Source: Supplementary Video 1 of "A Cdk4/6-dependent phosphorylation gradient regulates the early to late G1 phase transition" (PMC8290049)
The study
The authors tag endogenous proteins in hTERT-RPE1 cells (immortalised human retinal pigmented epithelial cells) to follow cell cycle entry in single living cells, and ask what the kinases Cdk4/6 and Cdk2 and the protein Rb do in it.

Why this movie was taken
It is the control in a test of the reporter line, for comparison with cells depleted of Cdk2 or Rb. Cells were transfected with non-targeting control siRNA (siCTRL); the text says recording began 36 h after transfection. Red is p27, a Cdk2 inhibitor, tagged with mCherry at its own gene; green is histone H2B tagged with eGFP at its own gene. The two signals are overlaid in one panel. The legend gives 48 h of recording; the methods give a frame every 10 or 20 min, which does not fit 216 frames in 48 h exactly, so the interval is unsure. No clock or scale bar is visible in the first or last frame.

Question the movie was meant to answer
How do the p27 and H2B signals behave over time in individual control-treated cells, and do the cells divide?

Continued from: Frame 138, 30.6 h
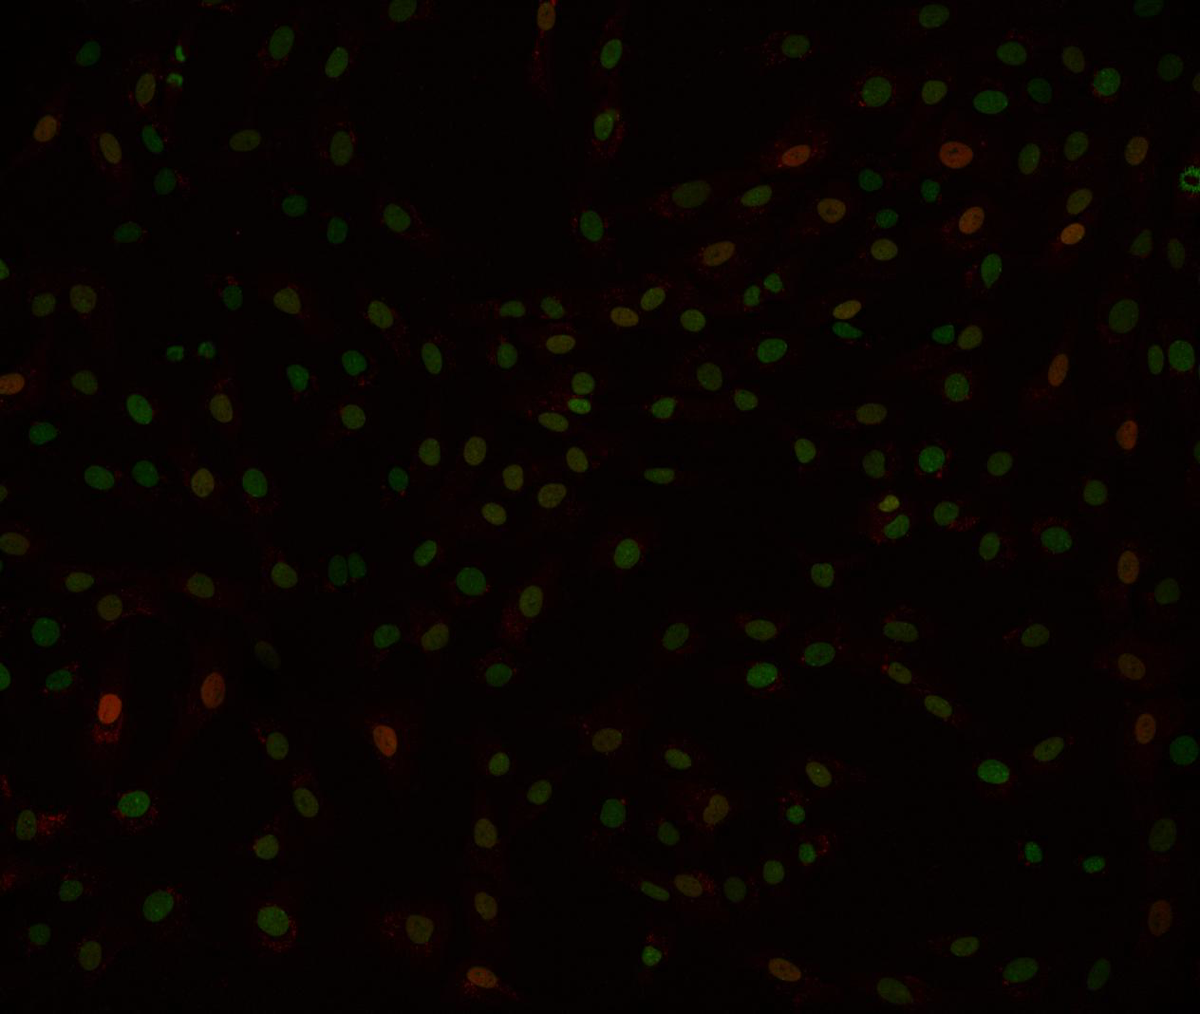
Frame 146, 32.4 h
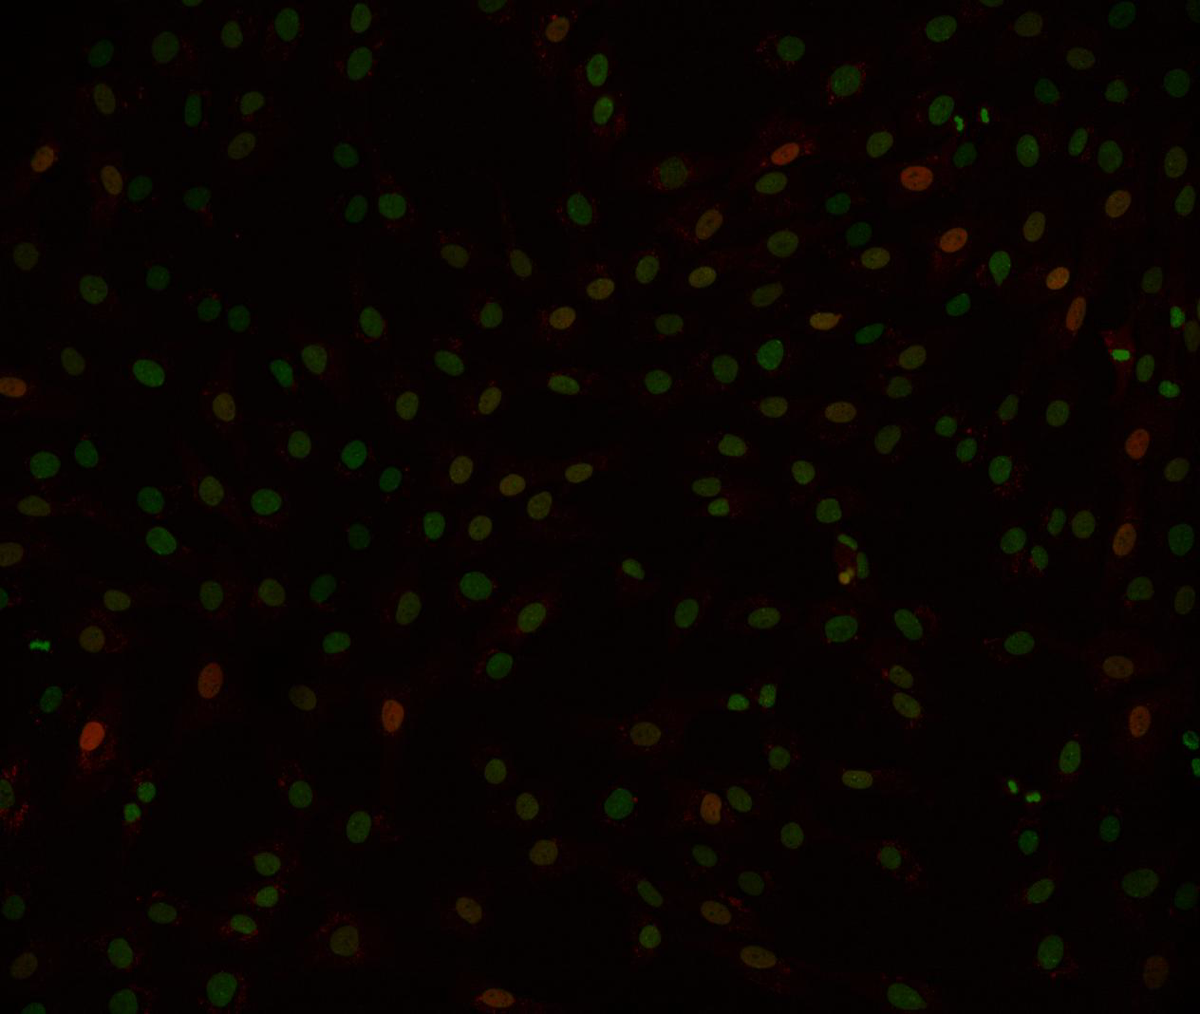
Mitosis keeps drawing on the G2 pool, though more slowly than in the preceding two hours: about eleven cells divide, and those I can trace back were mostly H2B-bright, p27-poor interphase nuclei at 30.6 h. The steps are fast. In the right-hand cluster, one nucleus is interphase at 30.6 h, condensed at 30.8 h and two small nuclei by 31.3 h; bright cells at lower left and centre split similarly. p27 recovery lags: the lower-right sisters born near 30.1 h remain p27-poor after two hours.

One right-of-centre division looks abnormal. Its mother, which carried a compact, p27-bright body against its nucleus, condenses at 31.9 h and by 32.4 h holds two elongated nuclei that have not moved apart, so cytokinesis may have failed.

Another right-hand cell, whose large nucleus still held modest p27, condenses at 32.1 h and forms a metaphase plate at 32.4 h, surrounded by diffuse mCherry signal. This may be residual p27 released at nuclear-envelope breakdown, although rounding also concentrates background.

An upper-right cell loses about half its p27 while its nucleus enlarges by a fifth, as expected near commitment, while its strongly p27-rich neighbours stay undivided.

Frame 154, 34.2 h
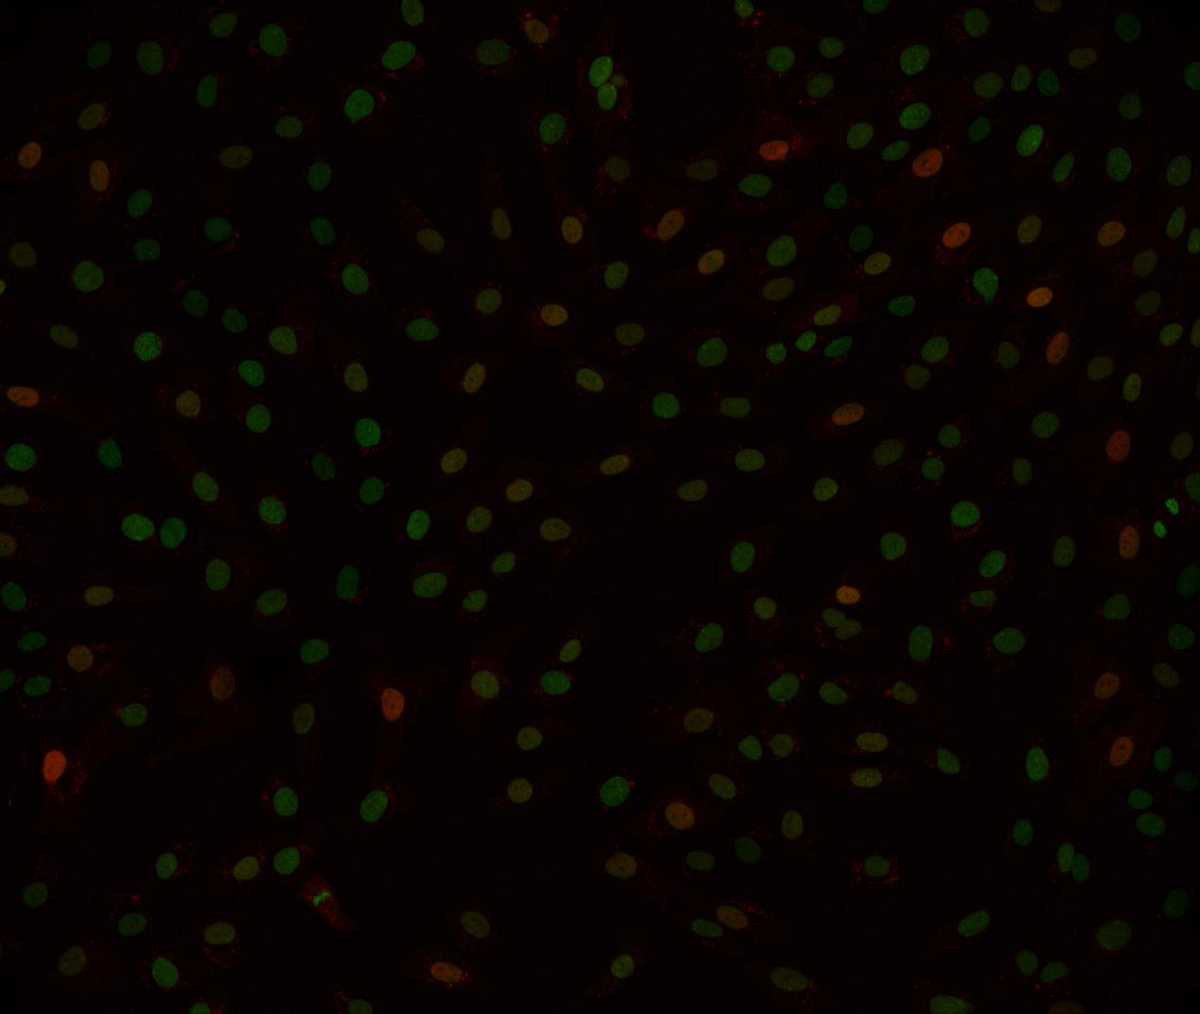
Division slows a little further, with about eight cells dividing in 1.8 h, and it is now clearer that nuclear p27 need not be fully cleared before mitosis. Near the bottom left, a large nucleus with modest p27 and fairly dim H2B stays in interphase until 33.5 h; its chromatin is condensed by 33.9 h and still mitotic at 34.2 h, with diffuse mCherry through the cell. This is the formerly p27-rich bottom-edge cell whose p27 fell from about 26 h, so it has now gone from high p27, through partial loss, into mitosis. High p27 there marked a reversible delay and not permanent exit.

A cell with slightly raised p27 near the top centre forms a plate at 32.6 h. With the right-hand cell from the last note, which divides by about 33 h, this makes release of residual p27 at nuclear-envelope breakdown more plausible, although rounding still complicates the signal.

Most mitoses still follow the usual route: an H2B-bright cell right of centre forms a plate at 33.5 h and two small sisters by 33.9 h. A right-edge plate at 33.9 h has separated by 34.2 h.

Most p27-rich cells stay undivided. One at lower left appears to lose some p27, perhaps approaching commitment.

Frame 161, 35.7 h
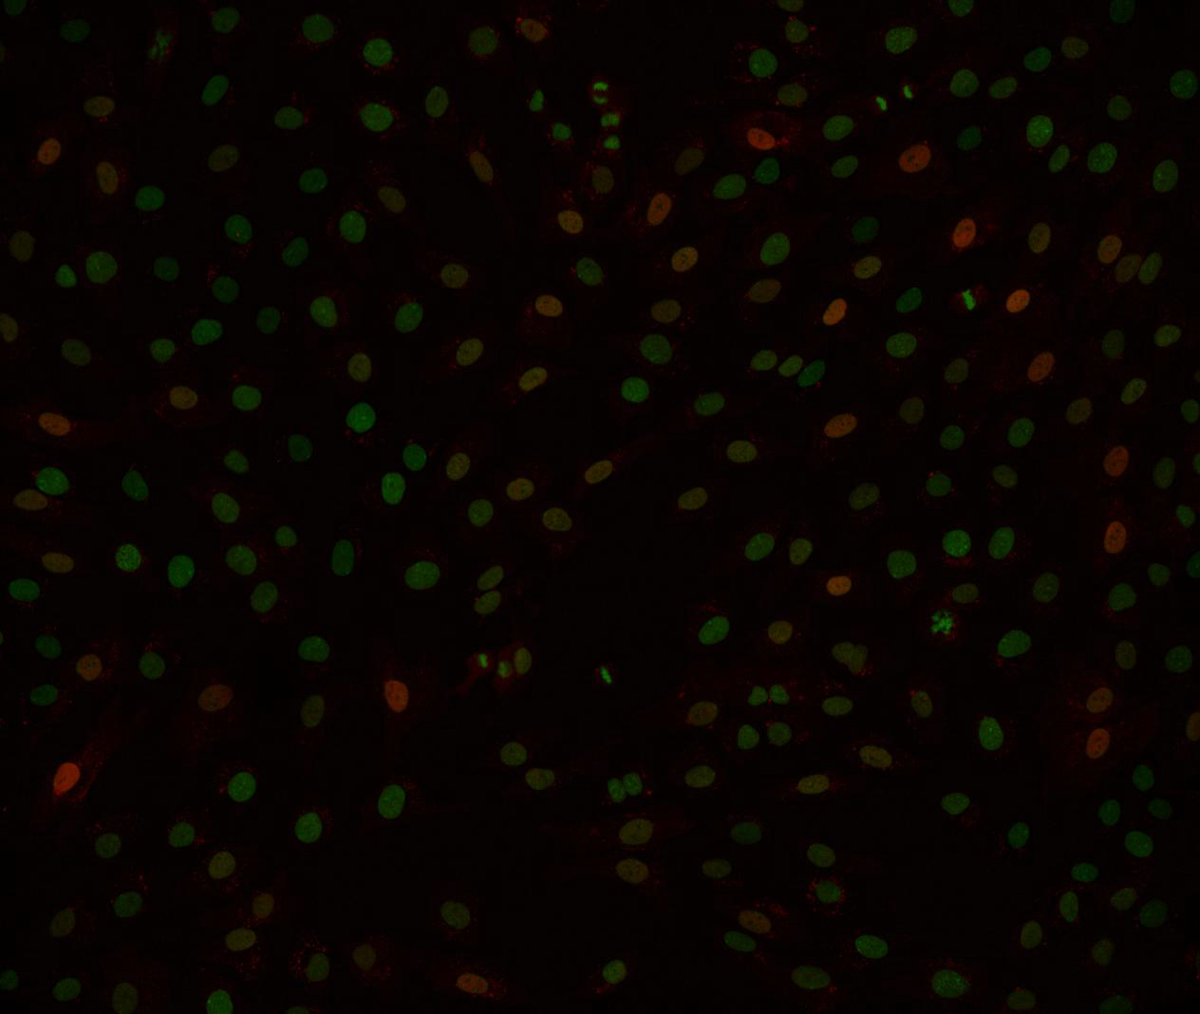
The G2 pool keeps feeding mitosis: about a dozen of some 240 cells divide or enter mitosis in 1.5 h. In the left cluster, two H2B-bright nuclei still in interphase at 34.2 h, perhaps with chromatin starting to condense, become small paired nuclei by 34.8 h. Their daughters migrate apart and remain p27-poor at 35.7 h. Near the top, two touching cells reach anaphase almost together, as sisters with similar cycle lengths might, though I did not trace their birth.

Residual p27 again does not block division. A central nucleus with modest p27, several times the level usual just before mitosis, separates its chromatin by 35.7 h with diffuse mCherry around it. A bottom-right cell that divides by 34.8 h shows a similar haze, but its nucleus beforehand held no more p27 than most, so the haze alone does not prove release. The bottom-right cell's probable daughters already show modest p27 about an hour later. Slow p27 recovery is therefore not universal; daughters may rebuild it quickly or inherit some undegraded p27.

The most p27-rich cells stay undivided, still consistent with prolonged G0/G1.

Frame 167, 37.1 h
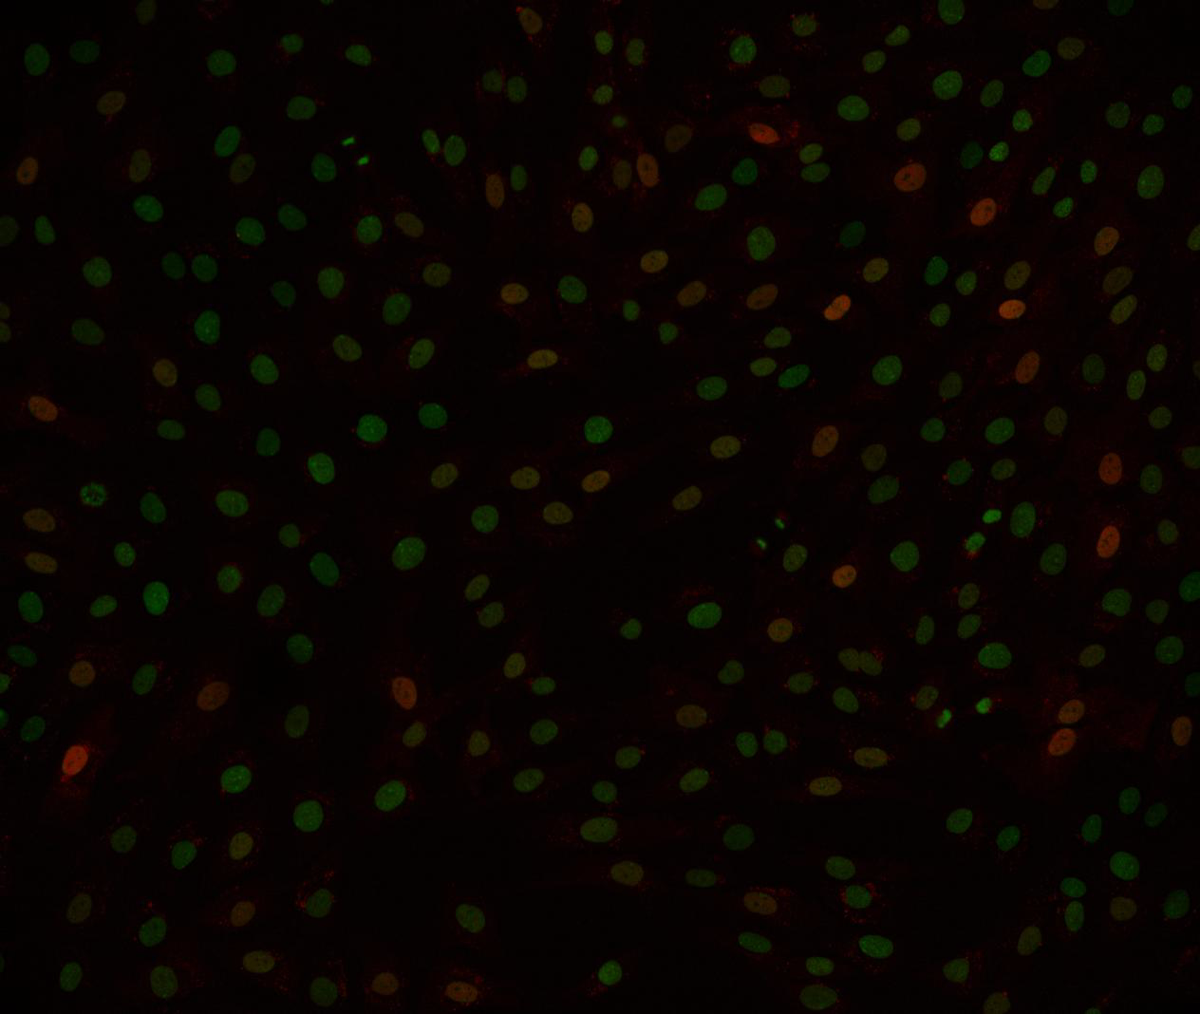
Mitosis is now draining the late-G2 pool quickly, with about eighteen divisions in 1.4 h, roughly twice the recent pace. One central cell, H2B-positive and low in p27, is in interphase at 36.4 h, has a metaphase plate at 36.6 h, separates its chromatin at 36.8 h, and is two small nuclei by 37.1 h. That is roughly 40 min if the interval is right, and it suggests the spindle checkpoint is satisfied promptly. A larger, H2B-bright cell to its upper left condenses at 36.6-36.8 h and is in anaphase at 37.1 h.

The newborn central sisters are small and fairly dim in H2B, as expected when replicated chromatin is shared between two nuclei. H2B brightness therefore probably reflects progress through the cycle, though compaction and focus also affect it. These sisters remain p27-poor.

The most p27-rich cells, at lower left and upper right, neither divide nor clearly lose p27, so delayed commitment persists beside rapid division.

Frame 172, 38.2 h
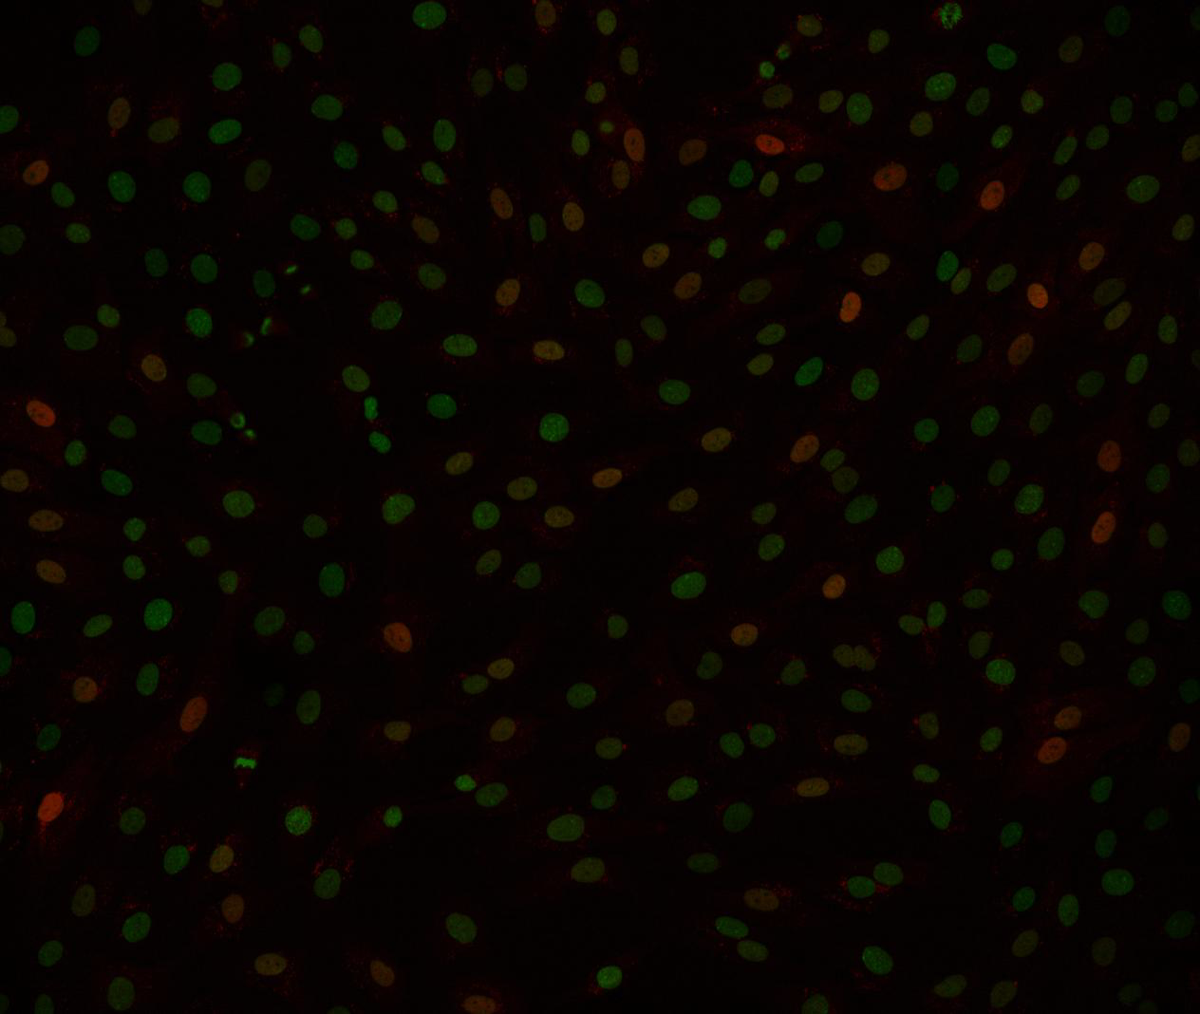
Mitosis is clustering in the left half of the field, where about ten cells divide within about an hour. They are mostly p27-poor, so this probably reflects neighbours, perhaps related by lineage, reaching late G2 at similar times. At far left, a ring of prometaphase chromatin at 37.1 h has separated by 37.3 h and forms two small nuclei by 37.5 h. A larger, H2B-bright cell condenses at 37.7 h, aligns its chromosomes at 38.0 h and shows reforming daughters at 38.2 h. Once chromosomes align, each step occupies about one frame, consistent with prompt checkpoint satisfaction and abrupt APC/C-driven separation.

Another cell divides at 37.5 h into sisters of clearly unequal H2B brightness. Focus is a likelier cause than unequal chromatin inheritance, so one nucleus's H2B level cannot by itself assign phase.

Away from this cluster, the upper-right cell that lost its p27 between about 31 and 34 h, then grew large and H2B-bright, reaches metaphase at 37.5 h and anaphase at 37.7 h. Its p27 loss therefore did mark commitment. Most newborn daughters remain p27-poor, while strongly p27-rich cells at lower left and upper right stay undivided without clear p27 loss.

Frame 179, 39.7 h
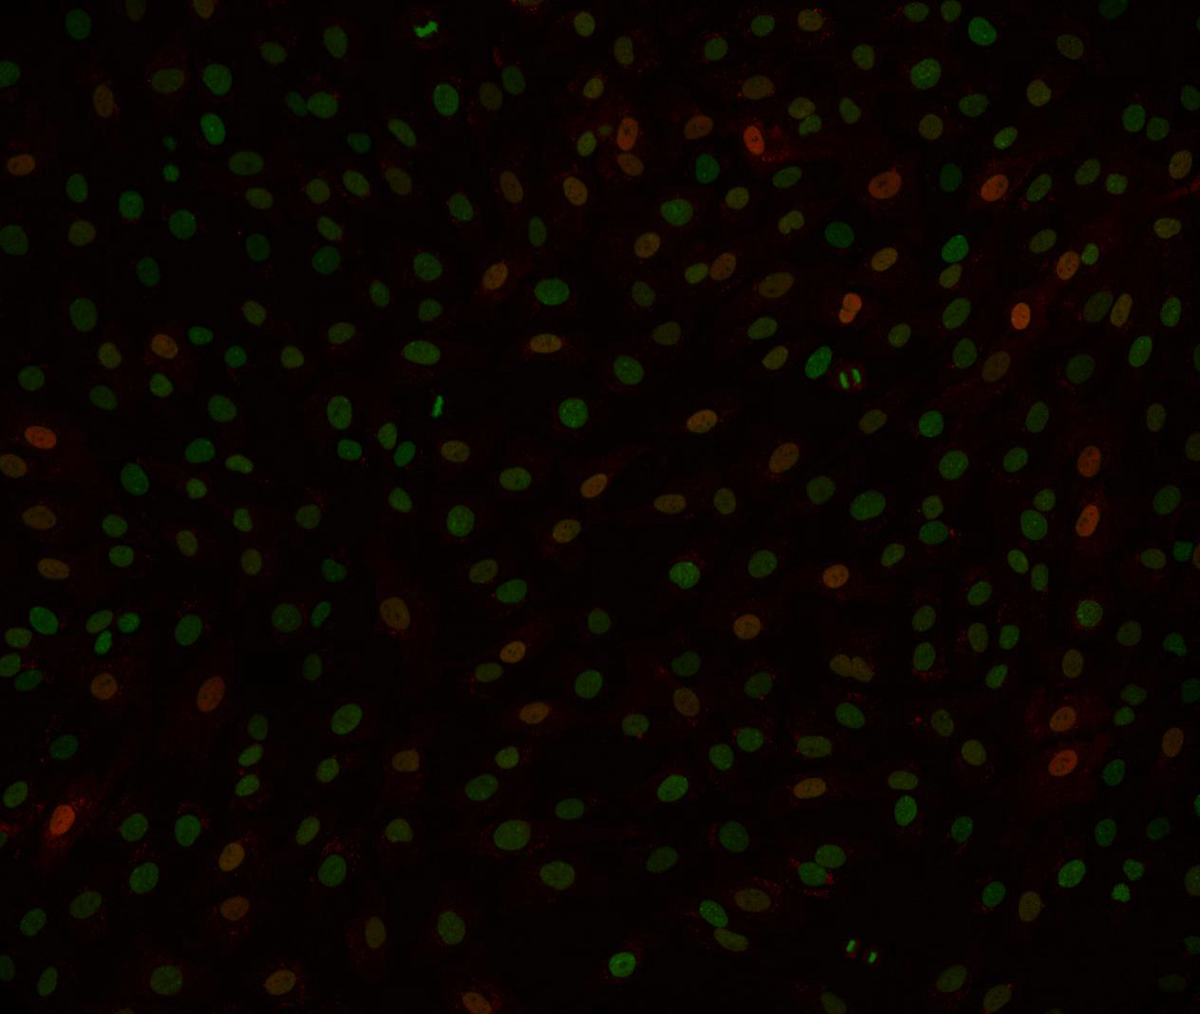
The left-hand cells continue their mitotic wave, and the chromatin again passes from condensation to separation in a few frames. One H2B-bright, p27-poor nucleus is in interphase at 38.2 h, forms a prometaphase ring at 38.4 h, separates at 38.6 h and is two small nuclei by 38.8 h. A neighbour to its lower right is a ring at 38.6 h and a metaphase plate at 38.8 h. Another H2B-bright nucleus goes from interphase at 39.5 h to a plate at 39.7 h. Anaphase cells elsewhere at 39.7 h, near the bottom edge and right of centre, show that division is field-wide.

Further back in the cycle, a strongly p27-positive cell left of centre loses nuclear p27, mostly after 38.8 h, while staying undivided. Its p27-rich neighbours at far left and lower left change little, so this is probably cell-specific p27 destruction as Cdk2 activity rises toward S phase, although reduced p27 synthesis or a focus shift could contribute.

